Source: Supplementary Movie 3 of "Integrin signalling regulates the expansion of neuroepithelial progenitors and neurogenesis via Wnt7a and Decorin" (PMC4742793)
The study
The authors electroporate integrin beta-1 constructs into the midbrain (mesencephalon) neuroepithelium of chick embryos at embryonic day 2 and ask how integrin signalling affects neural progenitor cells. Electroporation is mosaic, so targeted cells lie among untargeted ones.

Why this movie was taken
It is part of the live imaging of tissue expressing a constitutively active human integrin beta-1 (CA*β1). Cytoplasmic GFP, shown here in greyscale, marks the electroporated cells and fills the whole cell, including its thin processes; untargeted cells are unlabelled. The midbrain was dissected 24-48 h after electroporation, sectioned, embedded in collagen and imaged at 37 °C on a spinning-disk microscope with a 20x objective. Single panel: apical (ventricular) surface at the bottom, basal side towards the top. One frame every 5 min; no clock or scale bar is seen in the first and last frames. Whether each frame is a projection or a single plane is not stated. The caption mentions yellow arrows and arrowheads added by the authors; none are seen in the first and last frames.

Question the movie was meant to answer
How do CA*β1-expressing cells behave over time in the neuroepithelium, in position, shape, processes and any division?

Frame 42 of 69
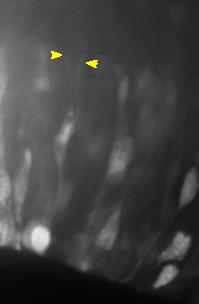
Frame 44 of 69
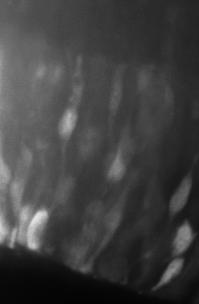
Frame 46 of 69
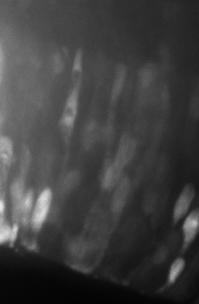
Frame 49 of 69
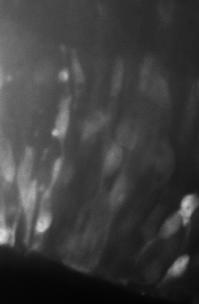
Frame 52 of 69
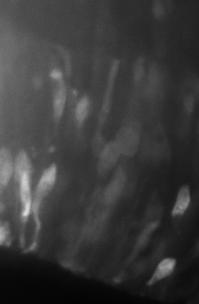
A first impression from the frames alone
Sister stalks bow around a rounded dark space and then straighten: an unlabelled cell may wedge between them. Seen: the bright daughter bends round a dark space at 44-45. At 52-53 the two stalks form a closed loop round an oval dark gap with feet nearly meeting at the surface, and by 55 they are straight with distinct feet. The marked pair showed a similar pair of strands round a gap at frame 20. Inference: an unlabelled cell may round up or intercalate between sisters at the apical side, bending their processes and later parting their feet. This would be a way for siblings to separate without losing adhesion. A loop formed by simple slack is also possible.

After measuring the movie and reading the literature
Sister-cell stalks bow around a narrow unlabelled gap
In embryonic chick brain lining, the thin stalks of one probable pair of sister cells bow apart for 5-10 minutes round a narrow unlabelled gap, probably because unlabelled neighbours are packed between them, but no cell was seen to push in or to drive the sisters apart.

Newborn neural progenitors hang from the ventricular surface by thin apical stalks. The first reader saw two probable sister stalks bow round a dark space and straighten, and proposed an unlabelled cell wedging between them.

What was not shown comes first. No movie has a second label, so no cell was seen in any gap; none was seen to enter; and the sister identity of the left stalk is inferred. A clear gap between sister stalks appears in 2 of 8 pairs across five movies, a faint one in 1, none in 2, and 3 pairs cannot be resolved. Only one wild-type pair is resolvable, and it has no gap, so any link to active integrin is open.

The loop itself is real. From frame 51 to 53 the stalks go from 9 to 17 px apart at mid-height, and return to 10 px by 56. Both bow outward at once, about 4 px each at 53. Single-stalk bends nearly as large occur at 54 and 58, so the opposed pair is the distinctive part. The interior is a third as wide as a mitotic cell, so an unlabelled stalk or slim soma fits better than a rounded cell.

Parts of the first reading fail. The bow at 44-45 lies on the outer side of the bright daughter. Feet were distinct just above the surface at 47, before the loop, and part only slightly later. Movie 4 shows a soma-shaped gap between two author-marked daughters for about 40 min, but the dark area was already below them when their processes re-grew on both sides. That is growing round, not wedging in.

That unlabelled cells bend labelled stalks is well supported. In wild-type Movie 1, GFP processes curve round GFP-free discs of about mitotic size. The paper's own Supplementary Fig 5A shows GFP processes arching round a GFP-free space that holds PH3-positive chromatin. Its caption concerns attachment only, and Fig. 3b stops before these frames. The paper thus displays the fixed counterpart without describing it.

The ideas are in print: neighbours insert between daughters in gut and epiblast, and mitotic cells in mouse cortex push neighbouring apical processes, which recoil. What remains is one live example of opposed bowing of probable sister stalks in chick midbrain. The likeliest reading is ordinary packing; slack stalks remain a fair rival. A second-colour membrane label would decide: no cell in the gap refutes the wedge, and entry before lasting foot separation would support it.

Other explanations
1) Slack or buckling with somata close above and feet joined below (20%). For: brief; somata 9-11 px apart at y=212 in 52-53; a foot bridge at 53; single-stalk bends of similar size at 54 and 58. Against: both stalks bow outward at once. 2) Projection or a z shift (10%). For: 140 x 0.5 um stacks were taken and how each movie frame was made is not stated. Against: both stalks are sharp together at 53. 3) Extracellular space (5%). Against: grey level well above lumen; weak because of blur. 4) Rounded mitotic unlabelled cell between the sisters (10%). For: Supp Fig 5A. Against: a third of mitotic width; an off-plane cap is possible. It fits the lateral bows at 44-45 and 58-59 better, untested. 5) A CA*b1 effect on sister gaps: cannot be judged, 0 of 1 resolvable wild-type pairs against 2 clear and 1 faint of 4 resolvable CA*b1 pairs. Bowing of non-sister processes does occur in wild type.

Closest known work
Nearest: PMC6023609 (opened by keyword). Same: unlabelled neighbours insert between sisters in elongated epithelia (8/10 divisions separated in mouse epiblast), and already-born daughters can be parted by a dividing cell; pseudostratified epithelia are named as attractive candidates. Differs: gut and epiblast, two labels, mostly during cytokinesis; here about 50 min after division with no label in the gap. PMC5702049 (opened by keyword): a neighbour separates 30% of gut sisters, 72-120 min after cytokinesis. PMC5931692 (opened by keyword): in mouse cortex mitotic cells push neighbouring apical processes, which recoil; predicts bow-and-straighten; sister stalks not scored. PMC8995095 (opened by keyword): chick endfoot protrusions pass round neighbouring endfeet; could explain the foot bridge. PMC6918779 (opened by keyword): neighbour exchange in a neural tube model. PMC10570144: abstract only. Left as new: a live view of opposed bowing of two probable sister stalks in chick midbrain, in 1 pair, plus a second, different case in Movie 4.

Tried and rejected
Gap is lumen: no, by grey level, though blur limits this. Gap is a mitotic cell in plane: too narrow. Bow at 44-45 is the same gap: no, opposite side of the daughter. Loop parts the feet: no clear jump at y=240, feet distinct before the loop. Movie 4 as proof of wedging: withdrawn, the dark area was already apical at frame 18. Movie 4 frames 8-13 also show a dark gap, but between one daughter and another labelled cell, not between daughters; I could not show it is the same body. Repeated frames, drift, sharpness: no artefact found. Movie 1 disc sizes are uneven (24-31 px by one method, about 17-34 by another). An attempted rate of stalk bends in unrelated neighbours was not made, so chance is not excluded.

